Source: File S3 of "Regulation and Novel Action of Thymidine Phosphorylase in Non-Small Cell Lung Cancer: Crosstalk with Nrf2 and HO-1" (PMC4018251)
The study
The authors study the enzyme thymidine phosphorylase (TP) in non-small cell lung cancer. They engineered human NCI-H292 lung mucoepidermoid carcinoma cells with retroviral vectors to stably overexpress TP together with luciferase (NCI-TP), and compare them with empty-vector control cells (NCI-EV) for proliferation, migration and effects on blood vessel formation.

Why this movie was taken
It is the NCI-TP half of a scratch assay; the NCI-EV control is a separate file. Cells were grown to full confluence, serum-starved for 24 h to block proliferation, and the monolayer was scratched with a pipette tip. Single greyscale panel, apparently transmitted light (Zeiss Axiovert 200 M), with no fluorescent marker described. The textured areas on both sides are the cell layer; the smooth central strip is the scratch. The caption states one frame every 30 min over 24 h, but the file holds more distinct images than that implies, so the exact timing is unsure. No clock or scale bar is visible in the frames supplied.

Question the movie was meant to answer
How do the TP-overexpressing cells and the scratched area behave over time after scratching?

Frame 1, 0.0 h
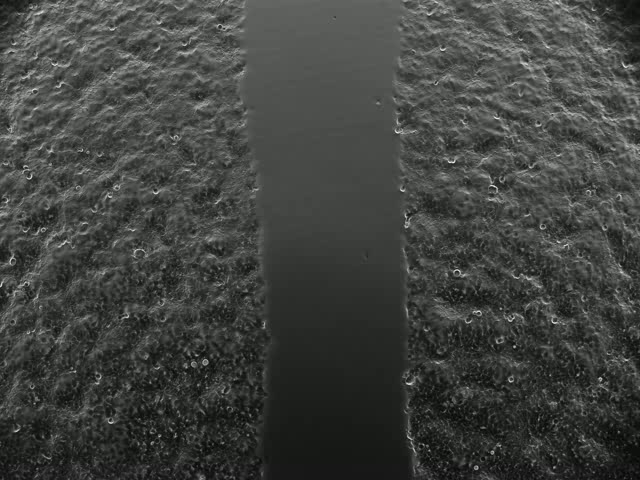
The system is a confluent sheet of NCI-H292 lung carcinoma cells that overexpress thymidine phosphorylase, an enzyme that splits thymidine into thymine and deoxyribose-1-phosphate; the sugar product has been linked in other work to cell migration and angiogenesis. In epithelial sheets generally, cells are held in place by cadherin junctions and crowding by their neighbours. Scratching gives the edge cells a free side, where Rac- and actin-driven lamellipodia can form and pull the followers along through those junctions. Because serum starvation suppresses division, closure should report mainly migration and spreading, although the block may be incomplete. Whether TP changes that rate can only be judged against the NCI-EV control.

At this moment the wound is fresh and the sheet has not visibly responded. The cells on both sides form a continuous, densely packed, ridged layer, and the strip between them is bare apart from a few specks. Both margins are fairly straight and abrupt, with no broad protrusions resolvable at this magnification; the bright rims along parts of one margin are probably cells loosened or rolled up by the tip. Scattered round, refractile bodies on the sheet are probably dead or loosely attached cells, perhaps shed during starvation or scratching, though a few could be rounded for mitosis.

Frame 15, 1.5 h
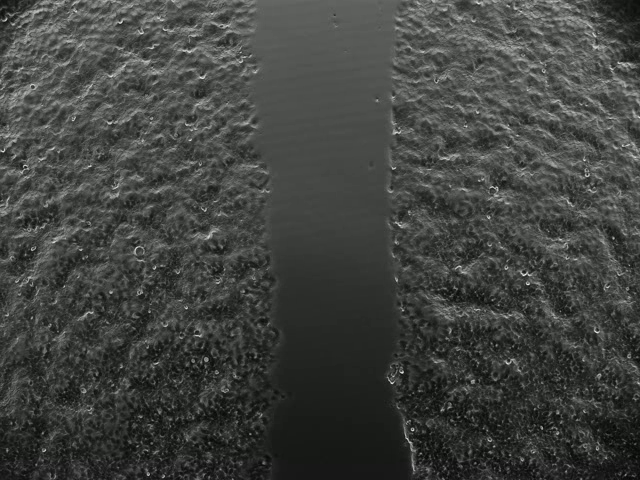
The cut sheet has begun to close the wound, with both edges moving into bare substrate as mostly continuous fronts. The gap has narrowed by very roughly a tenth to a sixth along most of its length, and because specks in the gap hardly moved overall, this is real advance. Cells just behind the lower margins look flatter and more separately outlined, and small lobes now break the straight cut, whereas ridges deeper in the sheet have barely shifted. That pattern suggests front-row cells are spreading and crawling first, probably through Rac-driven lamellipodia too thin to resolve here, with followers yet to be recruited.

The bright rim has gone from one stretch that advanced but persists at one end, where the margin has hardly moved. This fits the idea of a rolled or damaged edge that must re-adhere first. A refractile clump was carried forward with the front. Many round bodies have shifted or vanished, so they were probably loosely attached. Such early closure needs no division, but says nothing yet about TP.

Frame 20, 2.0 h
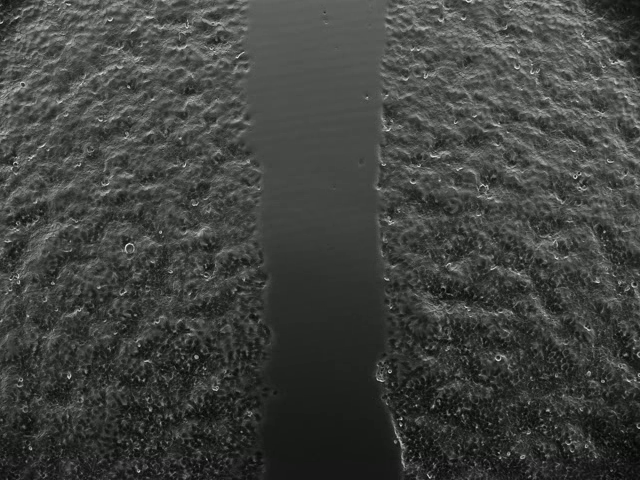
The sheet keeps closing the wound, but slowly and by small steps. The whole field has drifted sideways, and once that is removed using the specks in the gap, the two edges have together gained only a few percent of the gap's width. Both fronts stay continuous, with no cells breaking away, so the junctions are probably holding while edge cells crawl. One small lobe on the left front has moved forward with its neighbours rather than outrunning them.

Followers move only close to the wound. Cells just behind each front shift toward the gap by somewhat less than the edge itself, and this fades to almost nothing within about half a gap-width, while ridges farther back hold their place. If edge cells are pulling on followers through their junctions, that pull has so far recruited only the nearest rows; neighbours spreading into released space would look similar.

The margin with the bright rim has still not advanced, which fits a damaged or poorly attached edge. The refractile clump is again carried forward. Some small round bodies have moved or disappeared, consistent with loose attachment.

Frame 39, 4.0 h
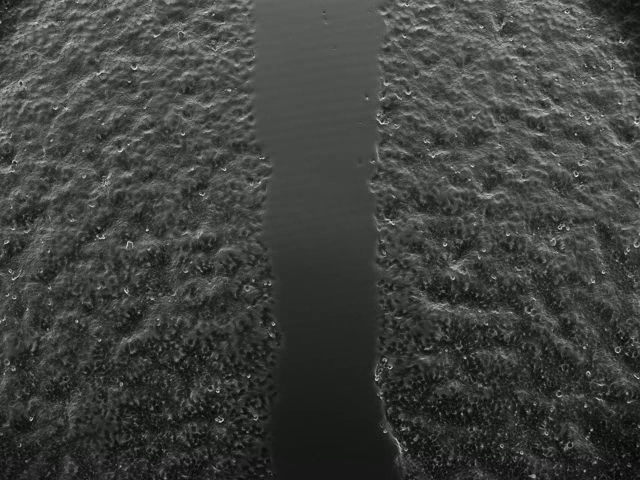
The sheet keeps closing the wound from both sides, and the gap has lost roughly another tenth of its width along most of its length. The specks in the gap hold their places, so this is real cell advance. The fronts moved gradually and stay continuous, with no cells breaking away, as expected if edge cells crawl while still joined to their neighbours.

The damaged margin has begun to recover: the upper part of its bright rim has moved into the gap about as far as intact edge, while its far end still lags. Cells there are probably re-adhering and being towed by their neighbours, which supports the earlier idea of a rolled or poorly attached edge.

Deeper in the sheet, a ridge has sharpened well behind the left front, perhaps from changing tension or slight lifting, but other ridges barely move, so follower recruitment remains uncertain. One ring-shaped body shrank and lost its round outline without visibly splitting, which argues against division, and is more likely a dying or flattening cell.

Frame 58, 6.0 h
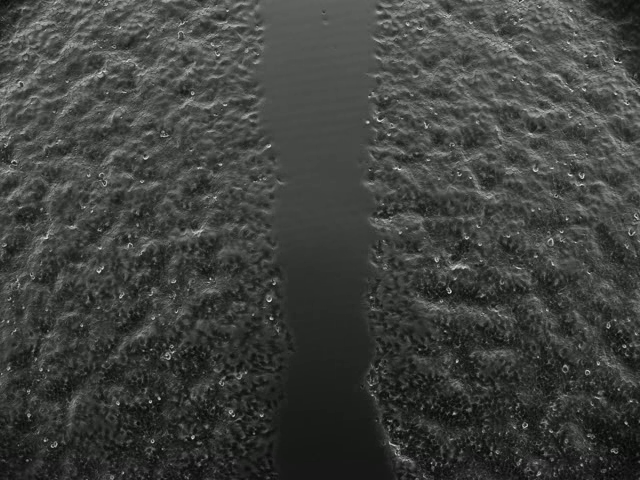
The sheet is still closing the wound by collective crawling, at about the same pace or slightly faster: the gap has lost roughly an eighth of its width along most of its length, with both fronts contributing. A speck in the gap has not moved, so this is cell advance, and the right front has now reached debris it previously trailed. Both edges are more scalloped yet unbroken, suggesting that some edge cells pull harder while junctions hold them in line.

Behind the lower left front, the band of flatter, separately outlined cells looks wider, so spreading probably now involves several rows. Ridges farther back hold their places, so any recruitment of followers is still local. A new ridge running back from the right front could reflect tension directed toward the wound, or simply uneven thickness.

The damaged margin is recovering unevenly: cells at its upper end now form a blunt point into the gap, while its bright lower rim lags. Round bodies come and go without a clear division.

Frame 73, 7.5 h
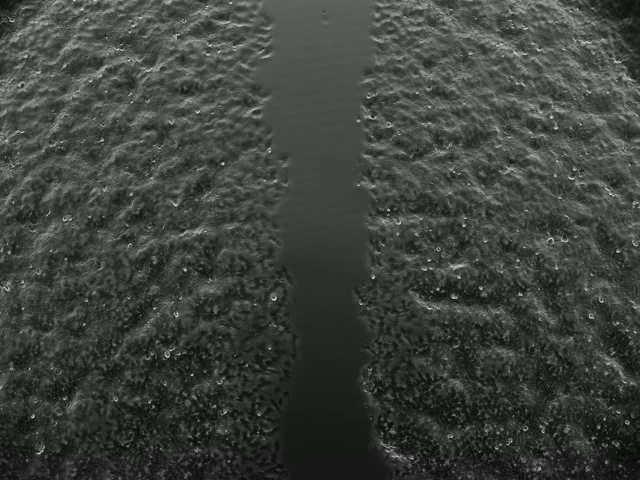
The sheet is still closing the wound by collective crawling, and the gap has lost roughly a tenth to a fifth of its width, most near the middle. Both fronts advance against a stationary speck, but less evenly than before. A multicell lobe has pushed out from the right front, and one midway along the left, each still joined to the sheet. Cells with stronger protrusions or better grip are probably leading locally while junctions tow their neighbours.

A round body just behind the left front has moved steadily forward, nearly as far as the edge, consistent with followers moving too, if it is firmly attached. Flattened, separately outlined cells also show more clearly behind the right front. Deeper ridges sharpen or soften but stay put, so recruitment still looks local.

At the damaged margin, the blunt point has nearly stalled while the lagging rim below it advances, suggesting that those cells are regaining adhesion. No division is clear; one new doublet may be two adjacent bodies coming together.

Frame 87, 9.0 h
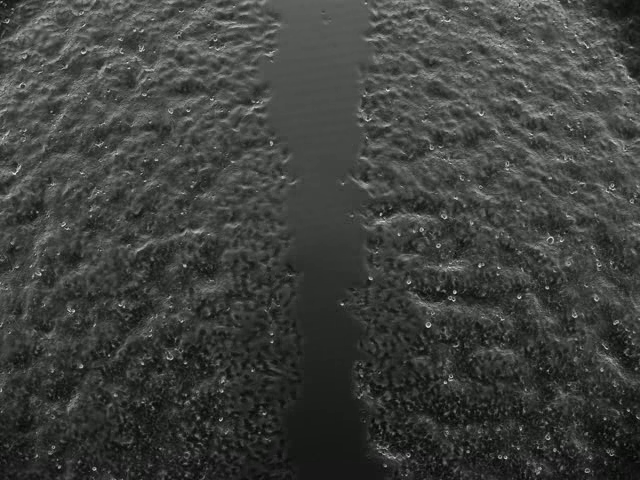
The sheet keeps closing the wound, now increasingly through local protrusions. The gap has lost very roughly a tenth to a fifth of its width in most places, and nearer a third opposite the multicell lobe on the right front. That lobe has sharpened to a point, and a second point has grown higher on the same front. Both are still joined to the sheet, so they resemble the leader-cell fingers described in other epithelia, where strong Rac-driven protrusion tows followers through junctions.

Behind the lobe, the front has advanced while the end of the nearest ridge stayed put, widening the band of flattened cells between them. Spreading and thinning, rather than bulk movement of the sheet, therefore probably supply much of the new cover. The damaged margin also advances, including its previously stalled point.

The round body I used as evidence for moving followers deformed and then vanished, weakening that inference; it may have flattened, divided or detached. Another round body appeared behind the right lobe, perhaps a rounding or newly settled cell.

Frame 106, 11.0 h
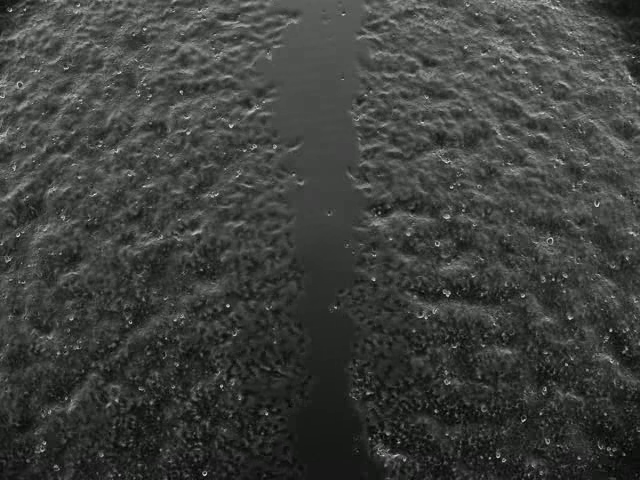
The sheet continues to close the wound by collective crawling, with both fronts gaining ground. The gap has lost very roughly a sixth of its width in most places and about a quarter opposite the large right lobe, while a speck in the gap stayed put. That lobe's tip is still joined to the sheet and has carried its refractile clump forward. New points have grown on the left front, flanking a bay that has barely moved. Leading is therefore probably local, set by differences in protrusion, grip or junctional pull, rather than equal along the edge.

Ridges deep in the right side show no clear shift toward the wound, so spreading near the edge still seems the main source of new cover. The bright lower rim of the damaged margin still lags, although the point above it advances.

A large ring-shaped body on the sheet kept its place and shape throughout, which makes a dead or arrested cell likelier than one in normal mitosis. Other round bodies shift or vanish without a clear division.

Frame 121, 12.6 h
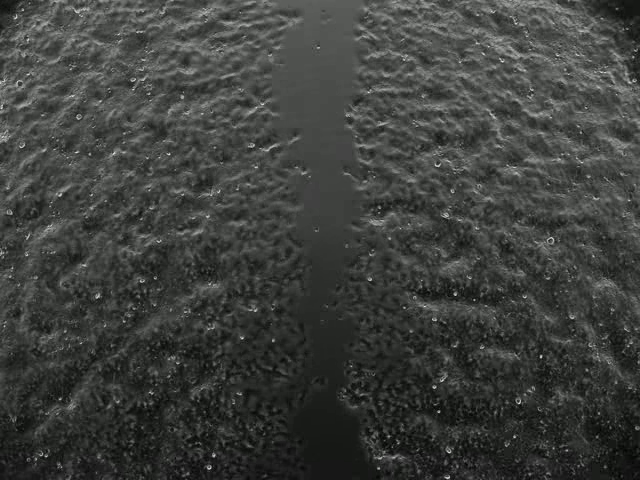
The sheet keeps closing the wound by collective crawling, now fastest where two protrusions face each other. Beside the damaged margin, the blunt point has pushed farther into the gap while a point on the left front advanced to meet it. The gap between them has shrunk by roughly two thirds, to a narrow neck. No contact is visible, so nothing yet shows whether these fronts will form junctions and stop. Opposite the large right lobe the gap lost perhaps a fifth, but near the upper end it changed little. The bright rim still lags, deepening the bay below the point, so re-adhesion there is probably incomplete.

The ring-shaped body and deep ridges held their places, again favouring local spreading over bulk sheet movement and a persistent dead or arrested body over normal mitosis. Several gap specks drifted together and are no longer a fixed reference. The right lobe lost its refractile clump, which was probably loosely attached debris or dead cells, yet kept its forward position.

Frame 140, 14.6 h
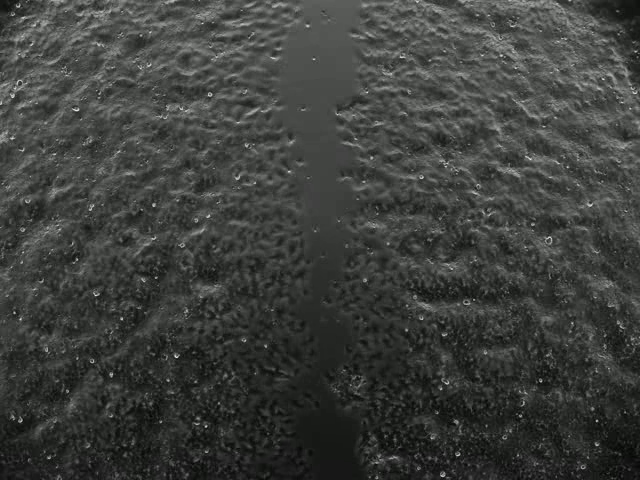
The sheet keeps closing the wound by collective crawling, and active leading has now spread to the upper right front. A blunt point with a refractile tip emerged there gradually, and the cells below it advanced too, so the gap lost roughly a fifth to a third along this stretch but little near its upper end. A stationary speck confirms real advance. Cells that were previously slow can thus become leaders, perhaps as their grip or protrusion strengthens.

The two facing points beside the damaged margin probably touched briefly. At about 13 h the small body at the tip of the left point abuts the right point, and half an hour later it sits against the right front, leaving only a faint, weakly textured strip behind it on the left. A tip cell may have bonded to the opposite side and been pulled across, or a loose body may simply have moved over. No stable bridge follows yet: a narrow channel remains, so lasting junction formation is still untested. Below, the lagging rim has finally moved into the gap and lost some brightness, as expected if its cells are flattening and re-adhering.

Deep ridges and the ring-shaped body stayed put while flattened cells became clearer behind the left front, again favouring spreading near the edge. Round bodies far back keep shifting over a stationary sheet, consistent with loose attachment; no division is clear.

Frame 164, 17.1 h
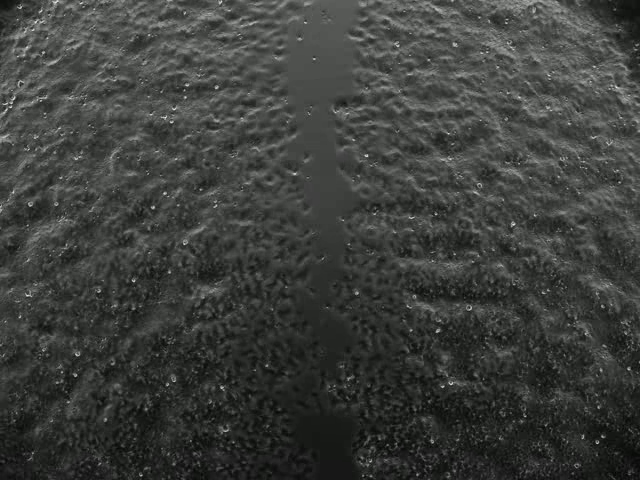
The two halves of the sheet appear to have joined lastingly for the first time. The facing points beside the damaged margin advanced until the narrow channel between them was no longer resolvable, leaving a cellular bridge between the upper gap and a bare pocket below. Once formed, the bridge persists and neither front recoils, so the meeting cells are probably adhering and may be forming cadherin junctions, though the dim contrast could hide a thin slit. The upper gap tapers toward the bridge, which would fit some zippering from that contact, but the pocket below meets it with a broad, blunt end, so zippering is not yet established.

Elsewhere the fronts advance modestly, with little change near the upper end, and the sheet as a whole has slowed: it now covers about 2% of the original gap per hour, against about 5% up to 9 h. Edge cells may be running short of followers or weakening in protrusion; the movie does not say which. The lagging rim has gained ground, narrowing the pocket, as expected if its cells are regaining grip.

Deep ridges hold their places, so spreading near the edge remains the likely source of cover. The large ring-shaped body shrank step by step in place until it could no longer be seen, without a daughter pair, which fits a dying or flattening cell better than one that floated off.

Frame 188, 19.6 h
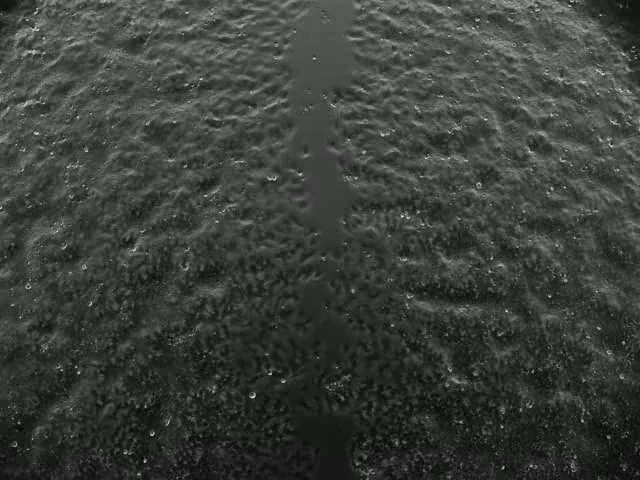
The sheet keeps closing the wound by collective crawling, but progress is now concentrated in the lower-middle gap. Opposing fronts there have pinched the space to a faint neck, nearly separating the broader upper gap from a bare island above the first bridge. Contact at this second neck is possible but unproven in the dim contrast. The first meeting site has not visibly reopened, which is consistent with lasting adhesion, though a thin slit could persist.

Near the upper end, and in the pocket below the bridge, the margins gained little. Closure therefore seems to depend on where fronts come close enough to meet, probably splitting the wound into separate islands rather than sealing smoothly along its length. The fixed deep ridges again favour spreading near the edge over bulk movement of the sheet.

One ring-shaped body on a right-hand ridge shifted, lost its ring outline and disappeared without a visible daughter pair, so detachment or flattening is likelier than division. Another stayed in place throughout.

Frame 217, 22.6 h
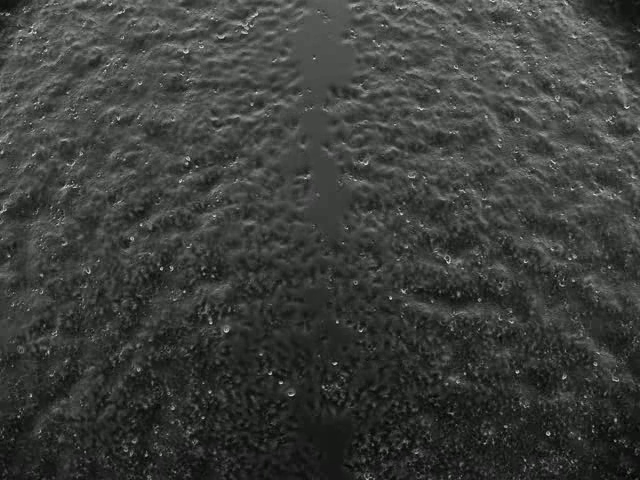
The sheet is now sealing the lower-middle wound: the faint second neck has filled with cell-textured cover, and the island between the two bridges has shrunk to small, ill-defined bare patches. This strengthens the earlier inference of contact at that neck, and the lack of recoil suggests that the opposing cells are adhering, perhaps through new cadherin junctions, although the dim contrast could conceal slits.

The main upper gap now tapers to a point at the new bridge, consistent with zippering from the contact as well as advance of both fronts. It has lost roughly a seventh to a quarter of its width along much of its length, while a gap speck stayed put. Opposing points midway along it have drawn together fastest, tightening a third neck to roughly a tenth of the original gap width, so fronts are again approaching at local protrusions well away from any existing bridge. The bottom pocket has narrowed modestly but remains open, with cover spreading down into it from the bridge.

Deep ridges still hold their places, favouring spreading near the edge. Round bodies on the left sheet shift, appear and vanish above stationary ridges, as expected for loosely attached cells; no division is clear.

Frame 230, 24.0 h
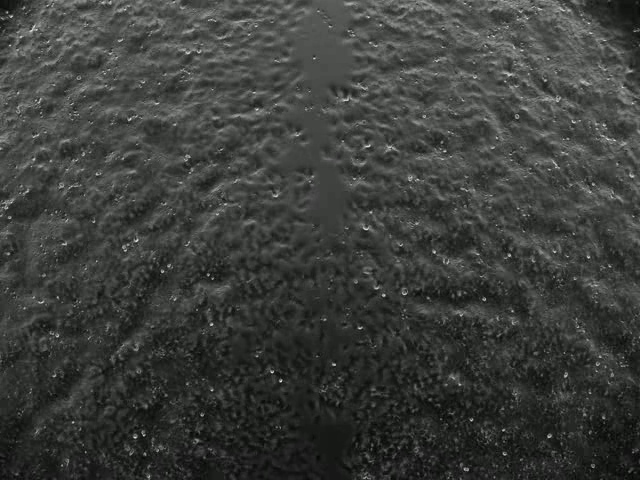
The sheet gains only a little more ground, mostly where the two sides have already met. The point of the upper gap has been covered slightly farther back from the bridge, and the small bare patches below it have mostly filled with cell texture. This fits continued zippering and spreading, and the bridges have not reopened, so adhesion there is probably lasting, though cadherin junctions are not shown directly. The neck midway along the upper gap is still open, and the widest upper stretch and the bottom pocket barely change, as expected if distant fronts must still crawl without help from a nearby contact.

Deep ridges stay fixed, again favouring spreading near the edge. A large ring-shaped body on a right-hand ridge shrank and deformed without a clear daughter pair, while another nearer the top kept its place; many others relocated between successive images, consistent with loose attachment.

After about a day, these TP-overexpressing cells have closed most of the wound but not all, with roughly a tenth of the original bare area left. The NCI-EV movie, with a scratch of nearly the same width, is already closed by about 15 h, so this pair gives no sign that TP speeds closure and points instead to slower closure.

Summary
Scratching gives crowded NCI-H292 cells a free side. In epithelia generally, edge cells then extend Rac- and actin-driven lamellipodia while cadherin junctions keep them in line and tow followers; none of these molecules is imaged here. At 0 h the sheet has two fairly straight, passive edges. By 1.5 h both fronts are advancing, and by 4 h the gap has lost roughly a quarter of its width at mid-height. Flattened, separately outlined cells spread behind the fronts, while deeper ridges stay put. From 7.5 to 14.6 h advance becomes uneven: multicell points lead, still joined to the sheet, and half the bare area is covered by 9 h. Closure then slows, from about 5% of the original area per hour to about 2% after 14 h. Facing points probably touch briefly near 13 h, a first lasting bridge is seen by 17.1 h, and a second fills by 22.6 h. At 24 h a narrowed upper gap and a bottom pocket remain. With starvation limiting division and no clear division seen, closure probably came mainly from crawling and spreading.

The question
The TP-overexpressing cells close most of the scratch as a cohesive sheet: 0, 4 and 11 h show both fronts advancing, 17.1 h the first lasting bridge, and 24 h extensive but incomplete closure, with roughly a tenth of the original bare area left. Compared with the paired NCI-EV movie, which starts with a similar gap, TP cells are about level until 7.5–9 h. The control then speeds up to about 11% per hour and is closed by about 15 h, while TP cells slow down. This pair therefore does not support faster migration with TP and suggests the opposite. In other cancer cells, too, invasion did not depend on their own TP, whereas their secreted products stimulated endothelial migration [PMC3068508]. One wound per line cannot prove a TP effect: the TP sheet looks more ridged from the start, so density or attachment may differ. Individual lamellipodia, junctions and cell tracks are not resolved, and dim contrast in the lower gap could hide slits. The file's 48 distinct images, each repeated, fit the stated 30-min interval.

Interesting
1. TP closure relies on local movement and thinning near the edge: flow toward the wound fades within about half a gap-width, whereas in NCI-EV it is stronger and reaches nearly twice as deep. Weak follower recruitment may explain the slowdown after 9 h. Fairly sure of the pattern, unsure of the cause; ridges may not track cells. Test by tracking labelled nuclei at matched density, with a division blocker and a TP inhibitor.

2. Multicell points, clear at 11 h, may contain leader cells. In other epithelia, followers pull on future leaders before these emerge [PMC6110746]. Contact between facing fronts may then promote zippering by 22.6–24 h. The points are clear; leader identity and zippering are tentative. Test by imaging actin, Rac activity and E-cadherin, ablating the tips, and blocking cadherin.

3. The bright-rimmed right margin lags at 4 and 11 h, then advances by 14.6 h, suggesting that damaged or rolled cells must re-adhere before crawling. Fairly sure of the delay, unsure of the cause; lost matrix is an alternative. Test with viability dye and focal-adhesion markers, comparing scratches with removable-barrier gaps on intact matrix.

